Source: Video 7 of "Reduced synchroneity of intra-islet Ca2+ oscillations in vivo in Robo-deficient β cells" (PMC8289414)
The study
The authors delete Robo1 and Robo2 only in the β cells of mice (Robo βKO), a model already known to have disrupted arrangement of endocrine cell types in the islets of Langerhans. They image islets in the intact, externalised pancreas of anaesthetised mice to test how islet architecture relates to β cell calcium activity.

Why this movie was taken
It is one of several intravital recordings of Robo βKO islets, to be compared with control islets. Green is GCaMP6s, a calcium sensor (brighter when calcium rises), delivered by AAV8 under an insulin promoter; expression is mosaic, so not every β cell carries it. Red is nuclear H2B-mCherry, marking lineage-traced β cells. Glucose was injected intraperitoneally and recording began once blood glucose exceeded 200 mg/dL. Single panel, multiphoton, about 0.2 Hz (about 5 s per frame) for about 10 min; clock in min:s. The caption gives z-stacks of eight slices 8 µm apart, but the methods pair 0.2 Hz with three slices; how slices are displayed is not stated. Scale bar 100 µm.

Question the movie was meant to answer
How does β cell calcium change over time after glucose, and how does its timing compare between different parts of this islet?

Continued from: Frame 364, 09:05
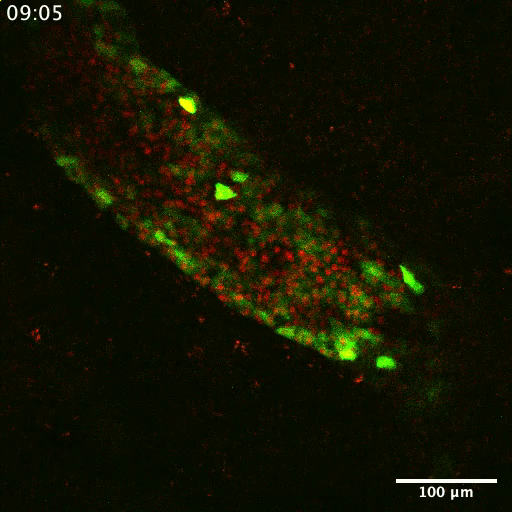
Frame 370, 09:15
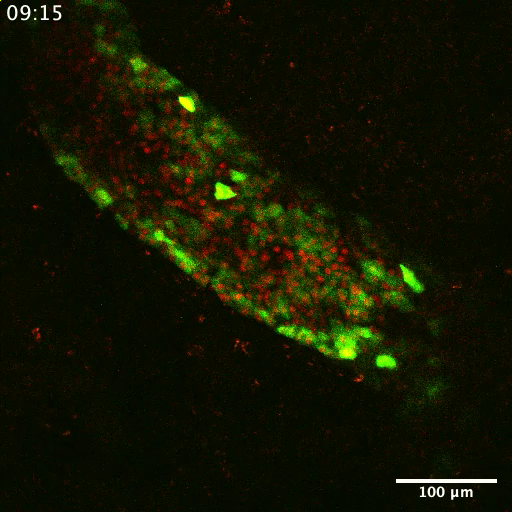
The β cells keep raising calcium together through the third upstroke, and the climb is already slowing as it did in the two earlier cycles. Between 09:05 and 09:10, GCaMP6s brightens in the interior, along both margins and toward both visible ends, then gains only a little more by 09:15. Probably resumed bursting still brings in calcium faster than pumps remove it, but the two are nearing the balance that sustains the active plateau and insulin release. The large central cell hardly changes because it is at the recording's ceiling.

The tip cluster looks stronger than the margins toward the end that leaves the field, but that reflects brighter sensor: relative to their own range, both ends are about two thirds up at 09:05 and about four fifths up at 09:10. There is therefore no sign of a later rise at that end. The faint cell beyond the tip brightens with the islet, as in earlier upstrokes, while the H2B-mCherry nuclei gain only slightly in contrast, so calcium explains it better than focus. No region stays behind, so coordination across the islet holds at this sampling.

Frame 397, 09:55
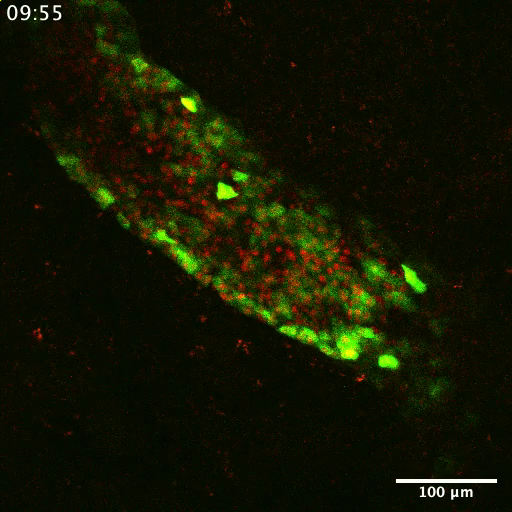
The β cells finish their climb and hold calcium high together in a third active phase, now about 55 s old. GCaMP6s rises by roughly 10% more over these 40 s, mostly before 09:35, then stays nearly level in the interior, along both margins and toward both visible ends, and no region drops out or pulses alone. The plateau almost reaches the height of the earlier two. The H2B-mCherry nuclei and GCaMP6s-bearing cells shift slightly as one, so the tissue is drifting rather than any cell changing its activity. Probably repeated bursts keep calcium entry matched to pumping, sustaining insulin release.

The margins toward the end that leaves the field are as steady as the tip cluster, so that end sustains its activity equally well, even though it left the last active phase first.

If the rhythm holds, the next shared fall would come near 11:20, beyond the roughly 10 min recording. Three shared rises and three falls spread over no more than about 10 s favour preserved coupling in this islet despite Robo loss. The order of the upstrokes, which differs by only a second or two between regions, and shared nerve or blood-borne input remain unresolved.

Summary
In this living Robo βKO islet, β cells cycle between shared high and low calcium after glucose. Probably, ATP from glucose closes K-ATP channels, voltage-gated channels admit calcium and gap junctions align neighbouring cells. K-ATP channels then reopen and pumps clear the calcium. GCaMP6s reports only calcium; voltage, ATP and insulin release are inferred.

Calcium is already at its active plateau at 00:00, sags slowly, falls sharply from 01:05–01:10 and nears a low plateau by about 01:55. It stirs faintly at 02:10, jumps across the visible islet at 02:15, stays high until about 04:35, and falls again to a second quiet phase. The next upstroke comes at 05:40, the third fall starts at 07:55, and the third upstroke comes at 09:00. Calcium remains high at 09:55. Active phases last about 135–145 s, quiet phases 60–70 s, and the cycle about 3.4 min. H2B-mCherry nuclei keep their places and most of their contrast, so movement or focus cannot explain these swings.

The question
Β cell calcium rises and falls in slow, nearly regular oscillations shared by the interior, both margins and both visible ends. The three upstrokes, at 02:15, 05:40 and 09:00, reach all regions within one 5 s sample. The three falls are shared but less simultaneous: the first begins toward the end that leaves the field, the second in the middle, and the third crosses from that end to the tip in about 5–10 s.

GCaMP6s traces from different parts of this islet correlate strongly (median about 0.94). One control islet of the study gives 0.92, and another Robo βKO islet only 0.10. This islet therefore behaves like a control one, and Robo loss does not abolish synchrony in every islet. Preserved gap-junction coupling is the likeliest explanation but is not tested here. A review of this mouse reports fewer β cell contacts without loss of connexin 36 (PMC9048200), so an islet that keeps enough contacts could stay coupled.

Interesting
1. The region that first ends the active phase changes from cycle to cycle. In isolated mouse islets, regions that start and end calcium waves also shift between oscillations (PMC11820133), so no fixed pacemaker is needed here. I am confident of the third fall's direction and moderately so of the first two; imaging at several hertz would test all of them.

2. One margin cell ignores the rhythm and, from about 03:20, brightens and enlarges over a minute while nuclei beside it stay sharp. It may be injured and calcium-overloaded, or autofluorescent. Confidence in the event is high and in its cause low; a spectral scan or a death dye would help.

3. The long margin toward the end that leaves the field is slightly furthest up in each upstroke. Cells there may cross threshold a second or two early. Confidence is low, because optical slices taken in turn could mimic this. The apparent delays of the brightest cells are mostly clipping at the recording's ceiling; only the large central cell may truly fall more slowly, perhaps from sensor saturation or buffering. Unclipped, single-slice recordings would settle both.

